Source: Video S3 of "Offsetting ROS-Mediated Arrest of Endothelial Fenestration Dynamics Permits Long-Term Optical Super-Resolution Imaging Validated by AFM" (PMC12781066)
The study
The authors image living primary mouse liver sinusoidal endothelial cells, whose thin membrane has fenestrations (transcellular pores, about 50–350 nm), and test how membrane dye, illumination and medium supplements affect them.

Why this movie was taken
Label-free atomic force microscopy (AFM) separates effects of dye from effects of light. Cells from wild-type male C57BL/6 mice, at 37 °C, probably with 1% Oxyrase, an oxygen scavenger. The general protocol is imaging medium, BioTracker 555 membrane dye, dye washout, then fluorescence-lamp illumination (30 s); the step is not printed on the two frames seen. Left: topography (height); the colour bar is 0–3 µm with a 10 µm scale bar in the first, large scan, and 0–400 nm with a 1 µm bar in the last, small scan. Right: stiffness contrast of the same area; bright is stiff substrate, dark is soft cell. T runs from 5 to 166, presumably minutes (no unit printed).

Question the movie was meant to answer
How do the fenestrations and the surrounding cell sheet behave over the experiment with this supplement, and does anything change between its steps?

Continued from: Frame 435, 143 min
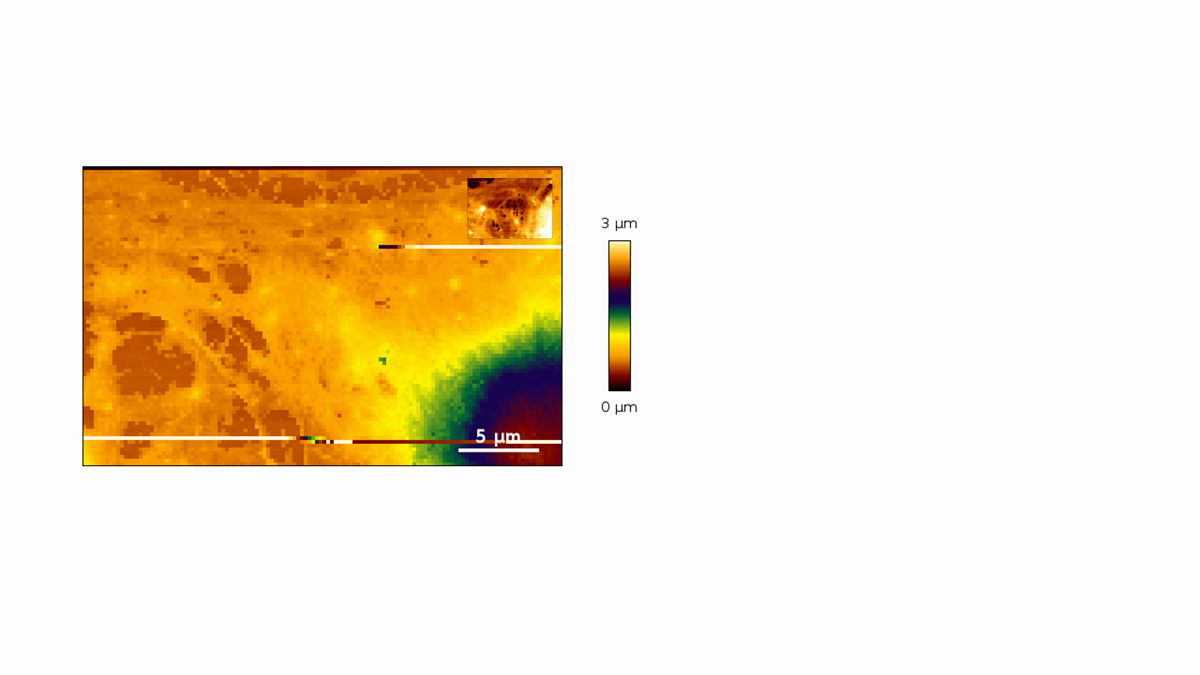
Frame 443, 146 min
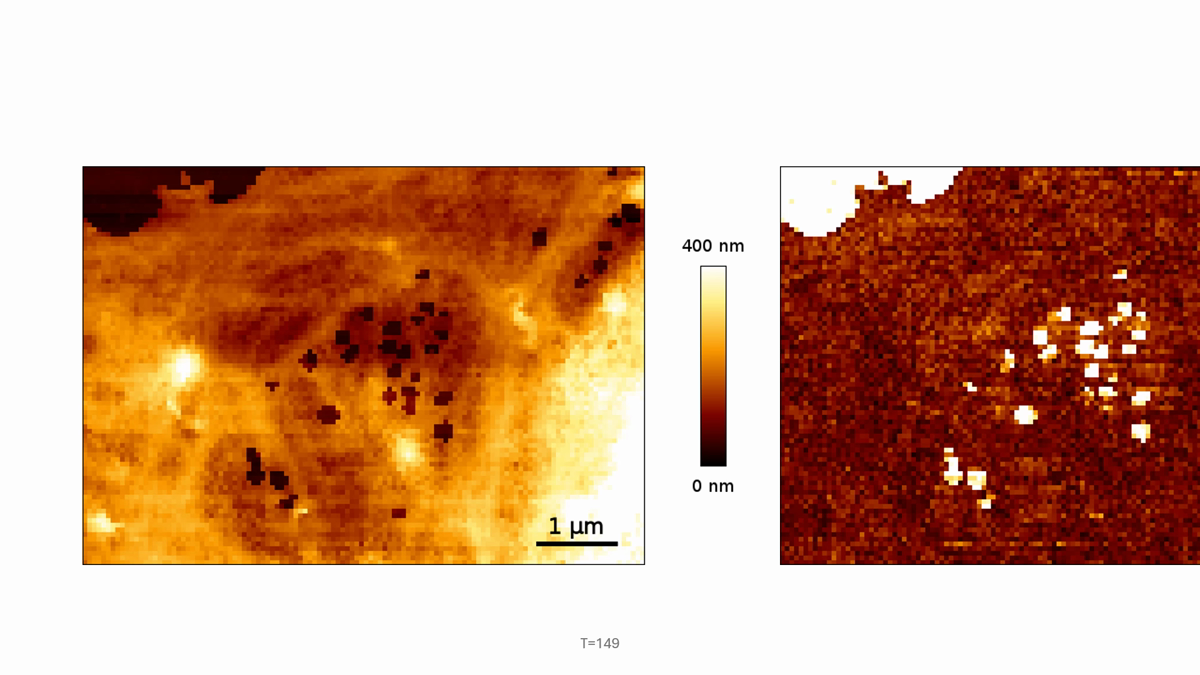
The cell does keep open fenestrations on this side of its body, as I suspected. The T=149 scan is the one just inset, so its identical pattern says nothing about stability, but its stiffness map confirms the pits. Wherever the cropped map reaches, nearly all the deep ones coincide with stiff specks, so they open to substrate. Roughly twenty pores, mostly 100–250 nm wide, sit in one main sieve plate and a smaller cluster, still separated by soft bridges rather than fused into gaps.

Thinness alone does not make pores: the depression adjoining the main plate is similarly low yet soft and unperforated, so local membrane or actin organisation probably matters too. One shallow, mostly soft pit could be forming or closing. Toward the dome, pits line a narrow trough beyond the map.

The scalloped corner gap is bare substrate, probably part of the cell margin.

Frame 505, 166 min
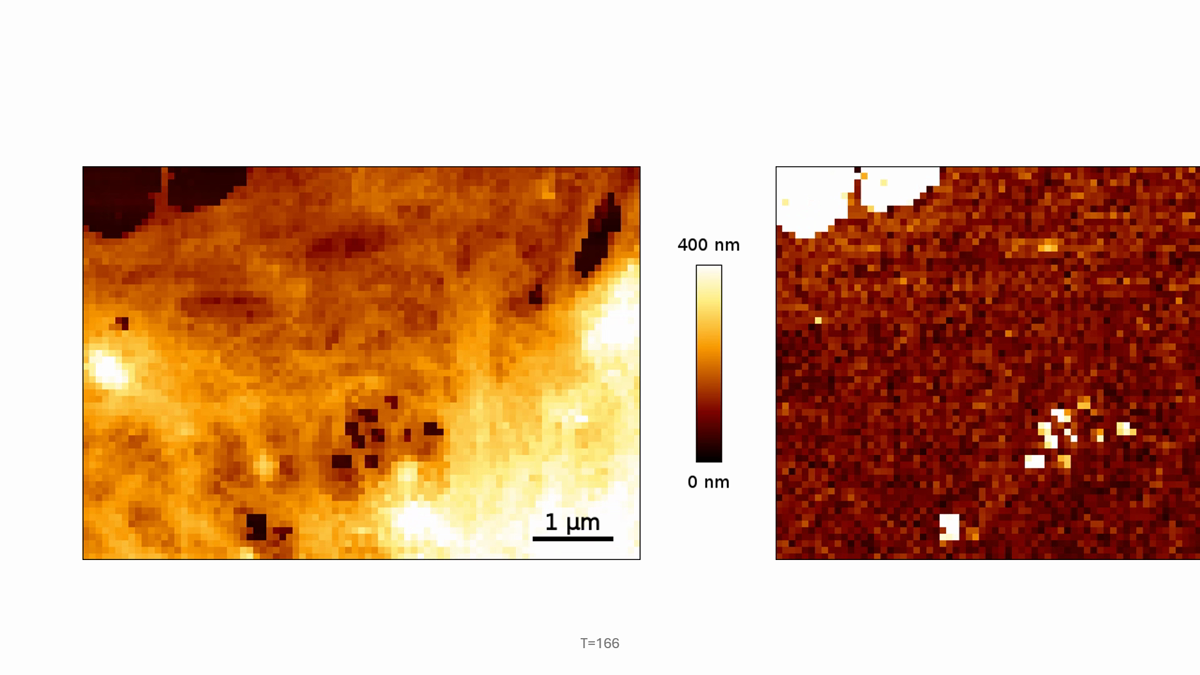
The cell is slowly losing open fenestrations here, and the main sieve plate contracts without tearing open. After T=153 its roughly twenty pores become a tighter cluster, and about ten remain at T=166. The loss is visible among the scans from T=152 onward, which are all equally coarse, so sampling does not explain it. The smaller cluster dwindles to one or two pores.

The plate ends about 1 µm farther from the margin gap, while that gap and the raised spot shift differently, so the sheet has rearranged beyond simple drift. Thick cytoplasm has advanced beside the plate, probably as actin remodelling separates the two membranes and closes pores.

The pits in the trough toward the dome are replaced by a slit about 1 µm long. They may have fused, but a gap entering from the scan edge fits too. The margin gap does not clearly widen and is crossed by a thin strand, so wholesale retraction is unlikely. The lamp was used about an hour earlier and the dye rinsed long before, so this is a late change at most; light, repeated scanning and ordinary turnover remain inseparable.

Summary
Liver sinusoidal endothelial cells flatten into a thin periphery pierced by fenestrations, grouped in sieve plates where the upper and lower membranes nearly meet. Pits with stiff floors identify open pores. Actin and spectrin probably hold the plates, as other work indicates [PMC8473804].

The titles name Oxyrase and four steps: control (T=5–36), BioTracker 555 (T=40–67), dye rinsed (T=69–100) and illuminated (T=106–166). In the control step the cells were well spread, with gaps between or within them at T=11. Plates rearranged within minutes at a steady 8–10% open floor, and one gap opened by T=36. With dye present, one region thickened and its open floor fell from about 8% (T=51) to 2% (T=67). After the rinse, in a different field, it rose from 5% (T=84–89) to 12% (T=100).

After the lamp it was about 7% at T=106; pores then thinned out centrally while a gap opened (T=106–115). Near another plate-rich region, small openings at T=133–138 were followed by gaps of 1–2 µm at T=143. Elsewhere on the cell, a plate with about twenty pores fell to about ten between T=149 and T=166 without tearing. The cell stayed spread throughout.

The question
The movie answers this partly. Something does change between steps: open pores are lost during dye exposure, before any lamp, become abundant again after the rinse, and drop after illumination, with gaps widening over the next 40 minutes. Yet fenestrations outlast the whole experiment, and the cells neither detach nor lose all their pores in the hour after the lamp.

The movie cannot prove that dye or light causes these changes. The field changes at the dye and rinse steps, six unscanned minutes span the lamp, and gaps also opened before the dye (T=36) and before the lamp (T=97). Pores in culture last only about 20 minutes anyway [PMC8473804]. In the companion movie with N-acetylcysteine, open floor also dipped in dye and was higher after the rinse, and its fine scans stayed at about 7–9% through repeated illuminations, with no micrometre-wide gaps. That favours late gaps being avoidable, but it is one movie of other cells, so protection by Oxyrase is neither shown nor excluded.

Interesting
First, after the lamp sieve plates appear to have two fates: opening into large gaps (T=137–143) or closing beneath thickening cytoplasm (T=149–166). Local actin tension may decide which. The outcomes are fairly clear, and one slit was seen widening, but fusion of pores within a plate fell in an unscanned interval; the cause is a guess. Continuous scanning of one plate with labelled actin, with and without a myosin inhibitor, would test it.

Second, pores were lost in dye and abundant after the rinse, before any lamp, which suggests a reversible chemical effect of the dye. I am unsure, because the two fields differ. Returning to one marked plate through dye, rinse and a mock medium change would test it.

Third, some thin cytoplasm stays unperforated beside open plates (T=84, T=149), so thinness alone does not seem sufficient for pores. I am moderately sure, since very narrow pores could escape the tip. Electron microscopy of the same area, with spectrin and actin staining, would test it.

Fourth, a round gap (T=97–100) was followed by a smaller oval one that shrank further by T=112, suggesting that cells might reseal gaps. Live AFM elsewhere saw micrometre holes disappear as such cells spread [PMC5554186]. I am unsure, because the pattern shifted between T=100 and T=106. Small gaps could be made deliberately and followed at fixed landmarks, with and without actin inhibition.

